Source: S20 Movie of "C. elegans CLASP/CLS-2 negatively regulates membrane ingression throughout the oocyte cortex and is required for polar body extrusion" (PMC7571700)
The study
The authors use live imaging of C. elegans oocytes to ask how the meiotic spindle relates to the contractile ring that pinches off the first polar body. They compare controls with oocytes lacking spindle assembly proteins, including the CLASP family protein CLS-2.

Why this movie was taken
It follows a contractile ring component in a cls-2(or1948) oocyte (CRISPR allele, probably null) during meiosis I; a matching control was filmed separately. The oocyte was cut out of the worm (ex utero). Green is mNeonGreen fused to anillin ANI-1, a cytoskeletal scaffold protein of the contractile ring; magenta is mCherry fused to histone H2B, marking chromosomes. Left panel: both channels; right panel: green alone. Spinning disk confocal stacks (1 µm z-steps) were projected in 3D and rotated; for the related figure, the paper says this was done to look down on the site of the ring. Stacks were taken every 10 s; the movie has 28 frames, played at 5 per second. No clock or scale bar is visible in the frames checked.

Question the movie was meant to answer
How is ANI-1 arranged near the chromosomes over time in an oocyte lacking CLS-2?

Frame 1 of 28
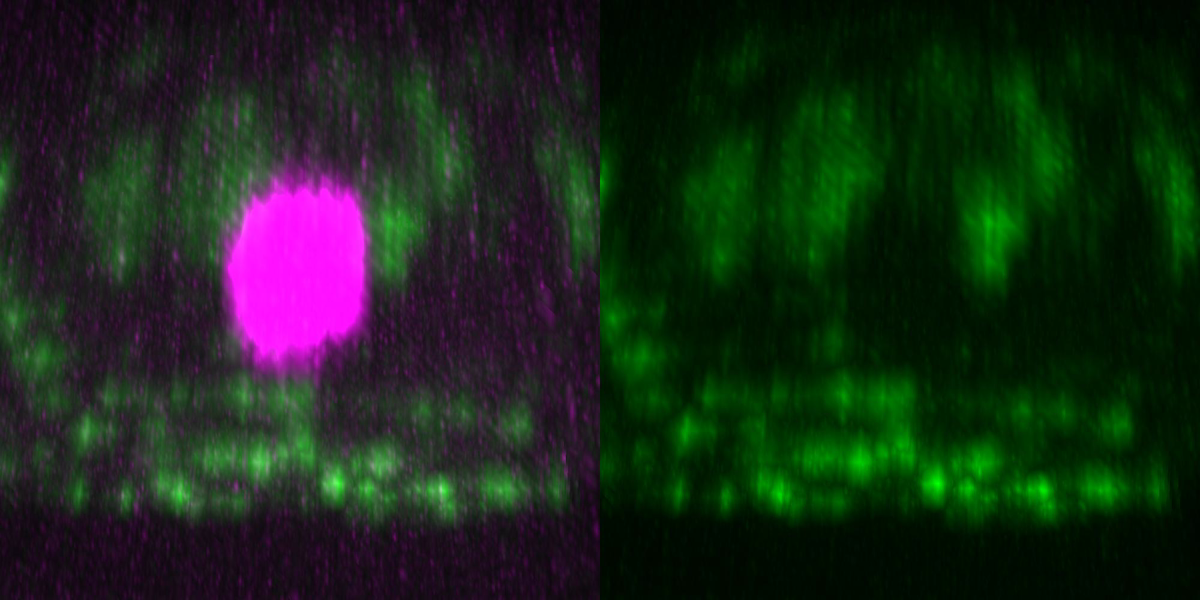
A C. elegans oocyte in meiosis I must discard half of its chromosomes into a tiny polar body. Normally its acentrosomal spindle sits against the cortex, and active RhoA drives actomyosin to contract across the cortex while a ring assembles over the spindle. Earlier work showed that the ring moves inward past one chromosome set, and that anillin ANI-1, which links RhoA, actin, myosin and septins, helps reshape it into a tube before scission. CLS-2 stabilizes microtubules and supports spindle assembly and the microtubules between separating chromosomes, so this mutant asks whether a ring can still form and be shaped when the spindle is defective.

At this moment ANI-1 has reached the cortex but has not organized into a ring. It lies in separate patches and small foci, some flanking the chromosomes and others far from them, with no continuous band enclosing them. This probably reflects early cortical contractility, when anillin gathers in many places before a ring is selected. The chromosomes form one compact mass with no sign of segregation, although H2B is too saturated to resolve individual bivalents, and stretching in depth probably elongates both the mass and the patches. The spindle is unlabelled, so its defect can only be inferred.

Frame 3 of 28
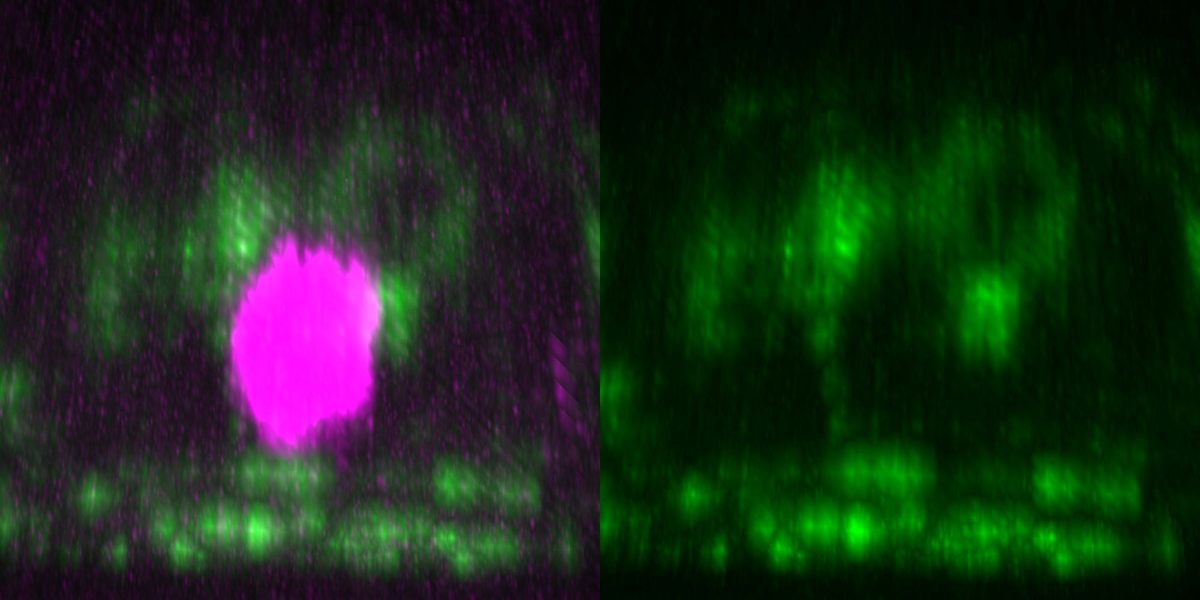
The cortex is beginning to gather ANI-1 around the chromosomes, but it has not yet built a closed ring. Over about 20 s, the diffuse patch on one flank narrows and brightens, while the patch on the opposite flank stays compact and strong. From the first flank, a faint line of foci runs along the chromosome mass toward the nearby ANI-1 patches. Beyond the other flank, weaker ANI-1 curves around a dark gap beside the chromosomes rather than over them, so this arc may be a passing cortical pattern, not the ring itself.

Cortical flow or local RhoA-driven recruitment probably concentrates the scaffold, and this movie cannot separate the two. ANI-1 also persists in many distant foci, so it is still not confined to one site. The chromosomes remain a single mass. They shift together with the surrounding ANI-1, which points to movement of the whole oocyte or focus, not spindle movement relative to the cortex.

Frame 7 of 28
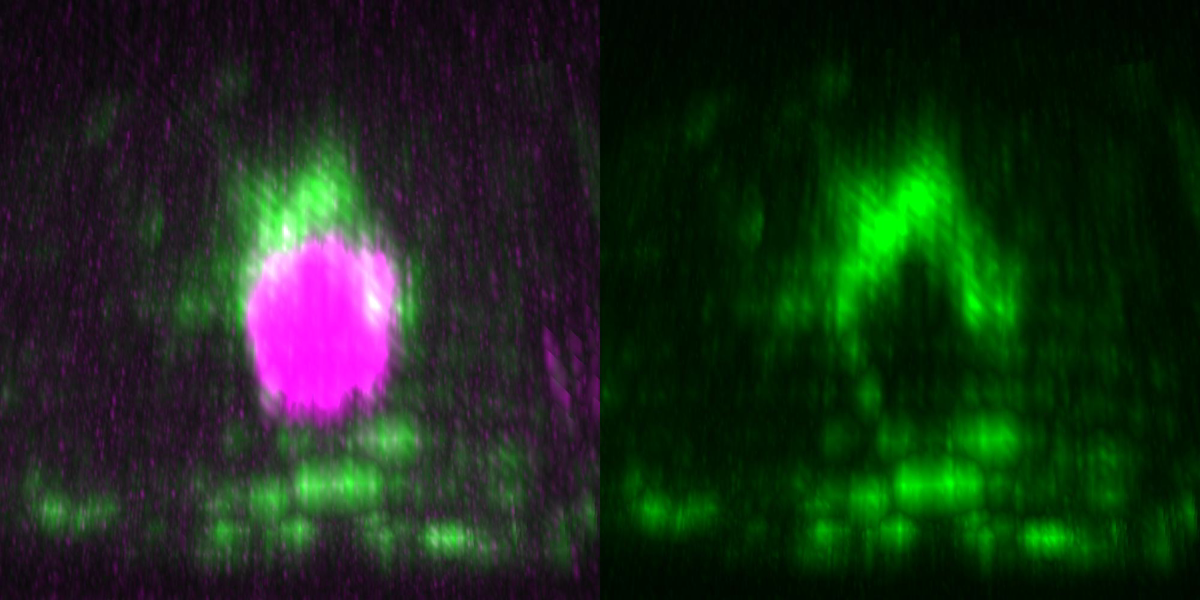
The cortex now assembles the separate ANI-1 patches into a continuous arch around one side of the chromosomes, the first convincing piece of a contractile ring here. Within about 10 s a faint bridge joins the two flanking patches, and over the next 30 s it thickens and brightens. Meanwhile, ANI-1 farther out on that side fades, including the arc around the dark gap, which supports reading that arc as a passing cortical pattern.

Loss farther out alongside gain near the chromosomes fits cortical flow sweeping scaffold inward, although local RhoA-driven recruitment plus disassembly elsewhere would look similar. The ring is not evenly built: on the opposite side only a weak string of foci and changing patches are present, so closure is uncertain. The flanks have hardly moved closer, suggesting assembly more than constriction. The chromosomes remain one unsegregated mass, so ring assembly can begin near them without CLS-2.

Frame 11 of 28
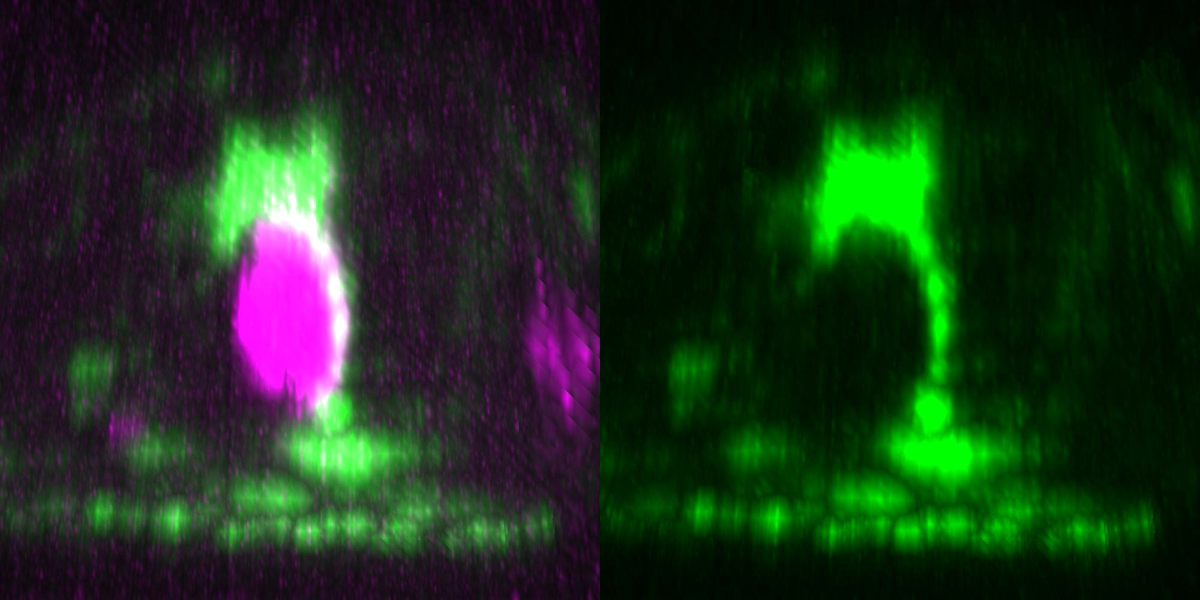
The cortex is turning the arch into a tighter but lopsided contractile structure. Over 40 s, ANI-1 concentrates into a dense block at one end of the chromosomes. One arm of the arch thins into a sharp, beaded cable along the chromosome flank, reaching a bright patch near the other end. The other arm fades, so ANI-1 now forms an open hook rather than a closed ring, although weak ANI-1 could be hidden by the display contrast.

Sharpening suggests that actomyosin is bundling and aligning the scaffold, perhaps under tension. The cable also moves inward, so constriction probably now accompanies assembly, but only along one side. The chromosome mass narrows and tilts as its cable-side edge moves inward. Compression by the cable, chromosome compaction or rotation of the mass could each explain this. No separation into two sets is visible, so ANI-1 reorganizes without resolved segregation. Whether the missing arm reflects loss of CLS-2 needs the control.

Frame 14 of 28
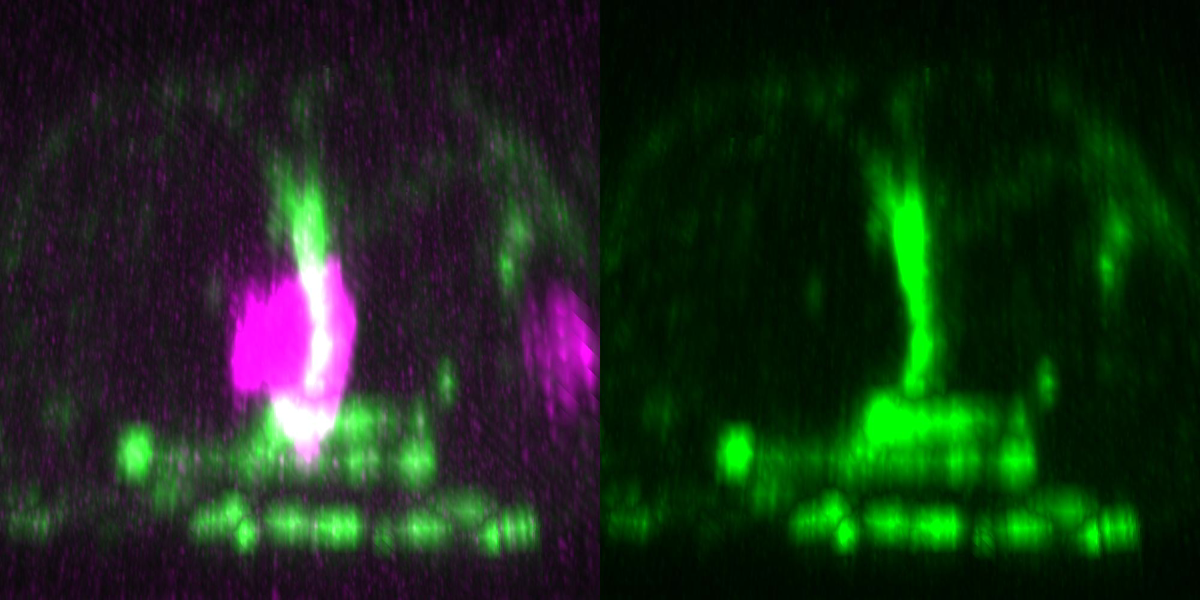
The contractile structure is collapsing from a hook into a single, nearly straight ANI-1 bar instead of enclosing the chromosomes. Over 30 s, the dense block narrows progressively from its open side toward the cable. A faint strand of the missing arm is briefly visible, then lost, while the cable thickens and the patch at its other end grows. Actomyosin tension could be drawing the block into line with the cable, although ANI-1 loss on the open side would look similar, as could a ring tilting toward edge-on in this projection. Other cls-2 oocytes often distort a forming ring and collapse it into one prominent furrow [PMC10569601], so the bar may be such a furrow, but no membrane marker shows it here.

The bar now crosses the chromosome mass, which shows on both sides of it. The mass has become two-lobed yet stays compact, still roughly a sixth narrower than when the arch formed. Compaction is expected as anaphase B begins, when oocyte chromosomes are most condensed [PMC10569601], though squeezing could contribute. Probably the cable is sweeping across the chromosomes or indenting them, but overlap in depth or early segregation could also give two lobes; no gap separates them. ANI-1 still brightens in distant cortical foci, so contractility is not confined to this site.

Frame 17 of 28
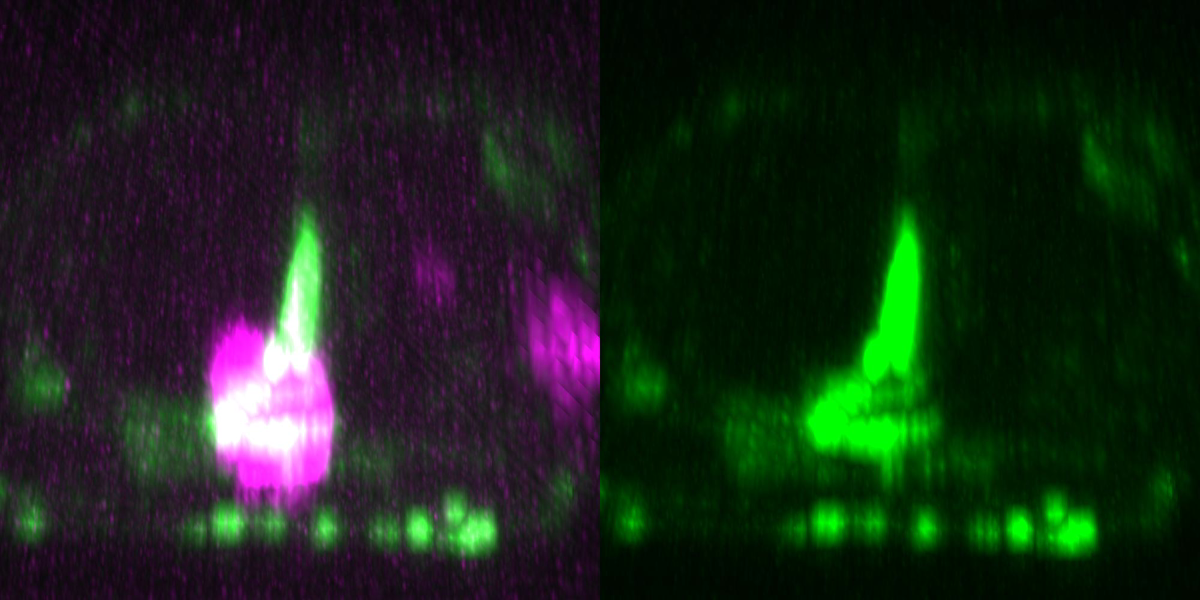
The contractile structure is losing its simple bar form and concentrating into a compact, branched ANI-1 assembly over the chromosomes, still without a resolved open ring. Over 30 s, the bar's outer end, formed from the earlier block, shortens and tapers. Its inner end bends and merges with the dense patch at the other end of the cable, which branches toward one chromosome flank. Weaker patches beside that patch fade stepwise, and the share of visible ANI-1 near the chromosomes rises from about 40% to 60%. Actomyosin probably gathers scaffold into this site, although ANI-1 in the chromosome region barely increases at first, so loss elsewhere explains much of the shift.

The chromosomes move along the bar's axis as its outer tip retracts the same way, so the dense patch, previously at their end, now overlies them. Because that patch stays nearly in place, this is not simply whole-oocyte drift; a shortening bar could carry weakly anchored chromosomes, or cortical pushing could move them. That weakens the idea of a cable steadily sweeping across them. A tilted, partly collapsed ring remains possible. The main mass still has no clear division. A faint, small H2B body crosses from one side of the chromosomes to the other, and because it approached from outside the mass, it is not a chromosome set leaving it.

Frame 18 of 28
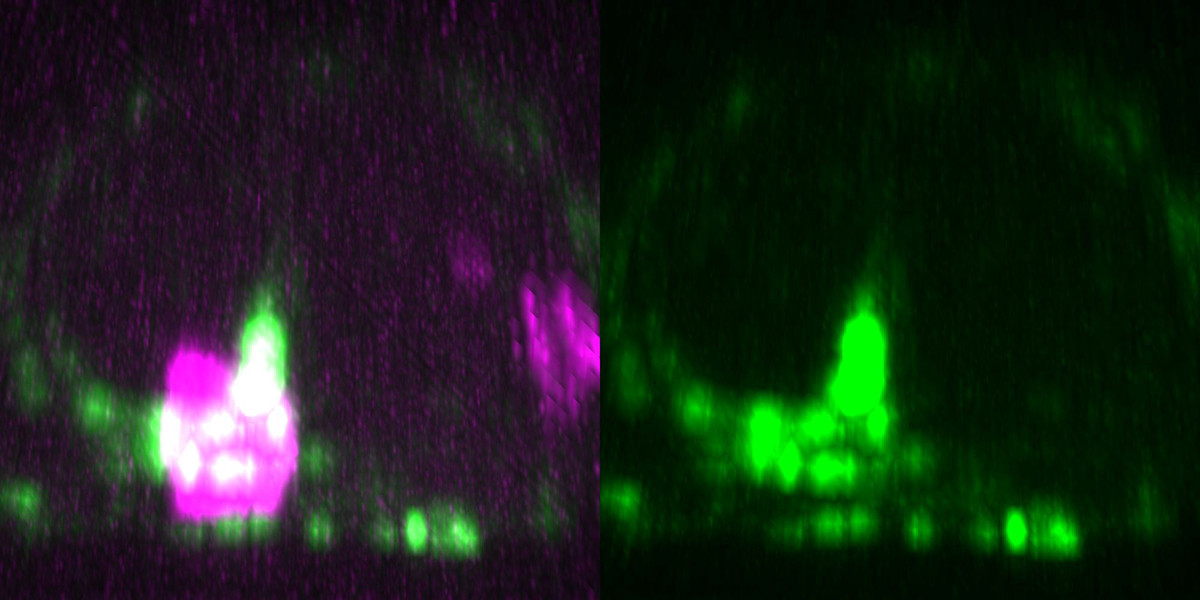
The contractile structure abruptly loses its compact form: within 10 s, the branched ANI-1 block breaks into separate foci over and beside the chromosomes, and the projecting bar shortens into a thick stub. The foci roughly outline a small, dim-centred loop with the stub on one side. This could be a remnant ring seen more face-on, but the gaps leave closure unproven. Uneven actomyosin tension probably tears or clusters the scaffold while reeling in the bar. Local ANI-1 disassembly, or a ring tilting between stacks, could look similar.

The chromosomes and the ANI-1 assembly now shift together toward one flank, while distant cortical foci on the other side barely move. This suggests local cortical flow carrying both, rather than drift of the whole oocyte, and it tempers the earlier impression that the chromosomes slide independently of the block. On the leading flank, diffuse ANI-1 gives way to weak foci trailing outward, so recruitment remains patchy. The chromosomes still show no clear separation.

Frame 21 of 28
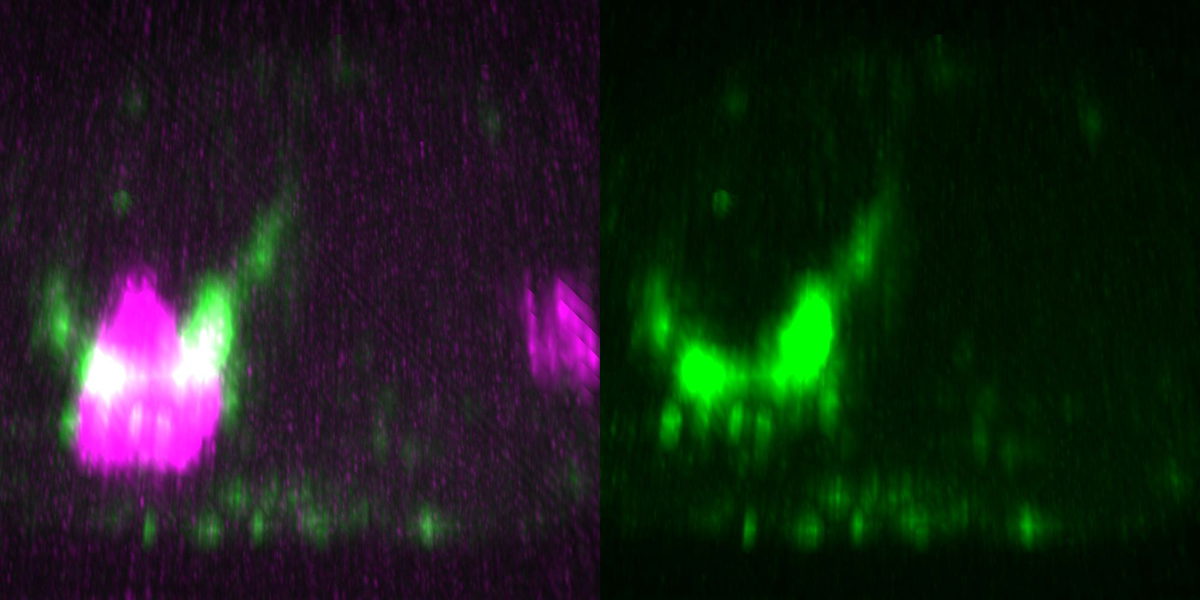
The contractile structure regroups within 30 s into two dense ANI-1 masses on opposite flanks of the chromosomes, so its break into foci was a brief rearrangement rather than lasting collapse. The stub tilts and settles against one flank, while foci on the other coalesce into a second mass. A faint bridge and a row of weak foci link them across the chromosomes, and tapering arms extend outward from both sides. Actomyosin is probably clustering scaffold at two sites. A tilted ring could also give two bright edges, but closure remains unproven.

The chromosome mass tapers to a tip between the two ANI-1 masses, with its wider part on the other side of the bridge. Squeezing by the ring or rotation of the mass could do this; no gap shows segregation. Chromosomes and ANI-1 continue moving together, away from a row of cortical foci that stays in place, supporting local transport. The strongest of those distant foci dim, but ANI-1 near the chromosomes falls too. Its share there stays at about 70%, so total visible scaffold declines without becoming more confined.

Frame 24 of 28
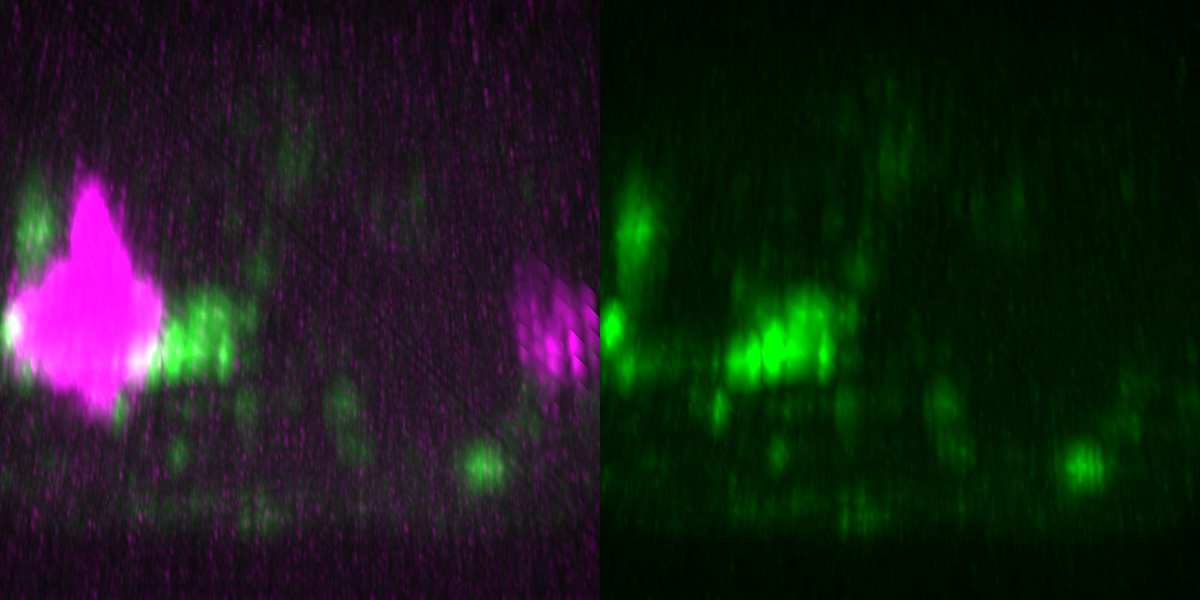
The contractile structure loosens on one flank of the chromosomes, as its two ANI-1 masses spread apart instead of closing. They first lengthen along opposite flanks, like the edges of a tilted ring, while the bridge becomes diffuse and their spacing hardly changes. Within the last 10 s, they separate sharply: one mass breaks into a looser, beaded patch beside the chromosomes, and only weak ANI-1 still spans toward the other. ANI-1 near the chromosomes has fallen by about a third over the interval. Tension or crosslinking has probably failed locally, but scaffold disassembly or tilting could contribute. The other mass meets the field edge, so its loss cannot be judged.

The chromosomes move with that mass and leave the beaded patch behind, so their shared transport has partly uncoupled. A separate H2B signal, of unclear identity, barely moves, which argues against stage drift; it may lie outside the oocyte, so it cannot exclude movement of the oocyte itself. The chromosome mass is now widest between the ANI-1 masses, which does not favour simple squeezing there, and shows no division. The row of distant foci fades, but a strong new one appears elsewhere, so ANI-1 still gathers away from the chromosomes.

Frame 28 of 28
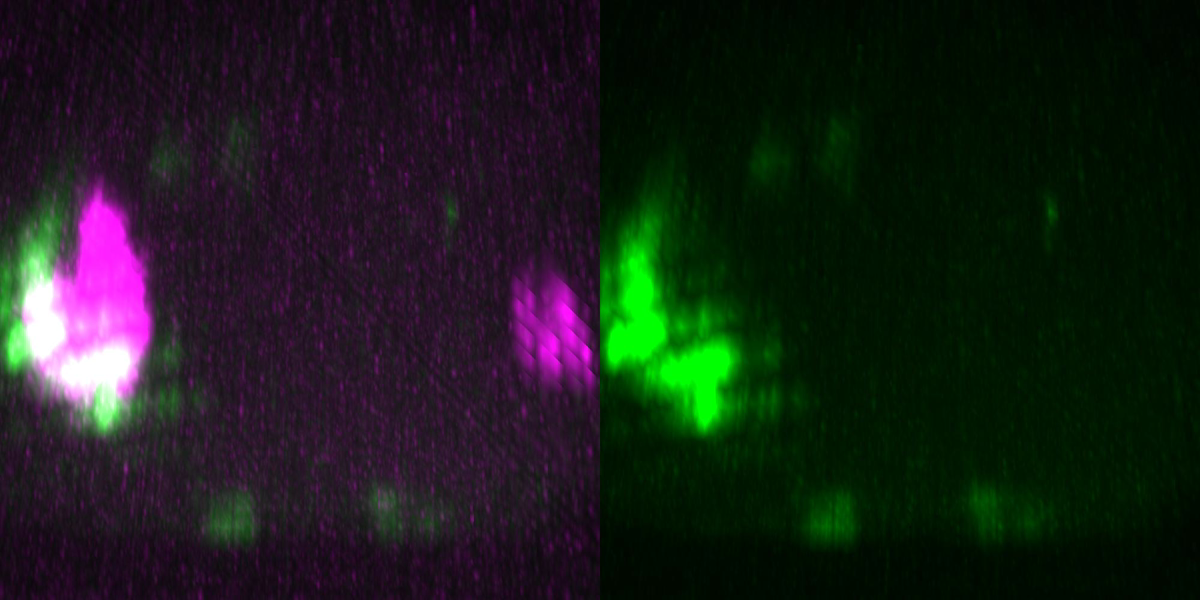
The contractile structure pulls itself back together, so the spreading was temporary. Within 10 s the beaded ANI-1 patch begins to compact, then moves against one end of the chromosomes and fuses into a dense mass. Meanwhile ANI-1 on the opposite flank brightens and lengthens into a nearly continuous bar. By the end the two touch, forming an angled, open cradle around one end and one flank. ANI-1 near the chromosomes rises by about half, so renewed actomyosin tension is probably joined by fresh recruitment; a tilted ring could also look angled.

The chromosomes' drift has now stalled, so the closing gap reflects ANI-1 moving to them rather than the two travelling together. Their mass narrows by about a sixth as the ANI-1 converges, consistent with compression, although rotation could do the same. Distant foci still appear and fade, but the cortex between them and the chromosomes clears of ANI-1, leaving more than 80% of the visible scaffold near the chromosomes.

The recording ends with no resolved closed ring, chromosome separation or polar body scission. Thus, without CLS-2, this oocyte still recruits ANI-1 and draws it together near its chromosomes, but does not visibly hold it in a stable ring.

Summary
To form a polar body, an oocyte must couple its chromosomes to a contractile ring in the overlying cortex. Anillin ANI-1 scaffolds that ring by linking RhoA, actin, myosin and septins. In this cls-2 oocyte, ANI-1 begins as scattered cortical patches (0 s) and gathers into an arch along one side of the chromosomes by 60 s. The arch becomes a lopsided hook (100 s), then a bar crossing the chromosomes (130 s), which concentrates into a branched assembly (160 s). This breaks into foci at 170 s and regroups into two flanking masses by 200 s. They spread apart around 230 s, then converge into an open, angled cradle by 270 s. Meanwhile the share of visible ANI-1 near the chromosomes climbs from about 20% to over 80%, with a dip at 230 s. Actomyosin probably drives these rearrangements, though neither actin nor myosin is labelled. Between about 150 and 230 s the chromosomes drift sideways by about one and a half times their own width, mostly together with ANI-1, then stall. The main chromosome mass is most compact around 100–150 s but shows no resolved segregation, and no polar body is released.

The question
The movie answers partly. Without CLS-2, ANI-1 still concentrates near the chromosomes, but its arrangement is uneven and unstable: patches (frame 1), a one-sided arch (frame 7), a hook (frame 11), a bar (frame 14), a branched block (frame 17), foci that may outline a small loop (frame 18), two masses (frame 21) and an open cradle (frame 28). No frame shows a clearly closed, lasting ring. The matching control (S19) differs: its ring is also brighter on one side at first, but it forms a dim-centred loop around the chromosomes and narrows to a dense ANI-1 mass with H2B on two sides. Lopsidedness alone is therefore not the defect; failure to keep a loop is the clearer difference. Other work found that cls-2 spindles never become bipolar, and that myosin rings in cls-2 oocytes are absent or unstable and often collapse into one or a few foci or a single furrow [PMC10569601], which fits the bar and blocks here. Closure cannot be excluded, because tilt, stretching in depth and display contrast could hide weak segments. One mutant and one control cannot show how often this happens, and the unlabelled spindle prevents linking ring shape to spindle structure. The final outcome lies beyond the recording.

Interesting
1. Chromosomes and ANI-1 move together across the oocyte (mainly frames 17–23), while distant foci stay nearly still; after frame 24 the chromosomes stall and ANI-1 comes to them. Cortical flow may drag a weakly anchored spindle. I am moderately confident of the relative movement, less so of the cause, because the separate H2B signal that also stays still may lie outside the oocyte. Imaging tubulin with cortical myosin, then lowering myosin activity, would test it.

2. ANI-1 disperses and regroups at least twice (frames 17–21 and 24–28). Contractility may persist while crosslinking or spindle guidance fails to stabilize a ring. I am fairly confident of the rearrangements, but tilt could exaggerate them. Faster imaging with myosin and RhoA reporters, in mutants and controls, would help.

3. ANI-1 first builds strongly on one side (frames 7–11), and much of the surrounding cortex later clears. The early build-up could come from flow or local recruitment, perhaps biased by spindle tilt. The late clearing probably has a broader cause: distant ANI-1 also fades in the control and across whole cls-2 oocytes (S26), as if cortical contractility ends everywhere except near the chromosomes. My confidence is low for the bias and moderate for the clearing. Tracking single ANI-1 foci, photobleaching and labelling the spindle would separate these possibilities.

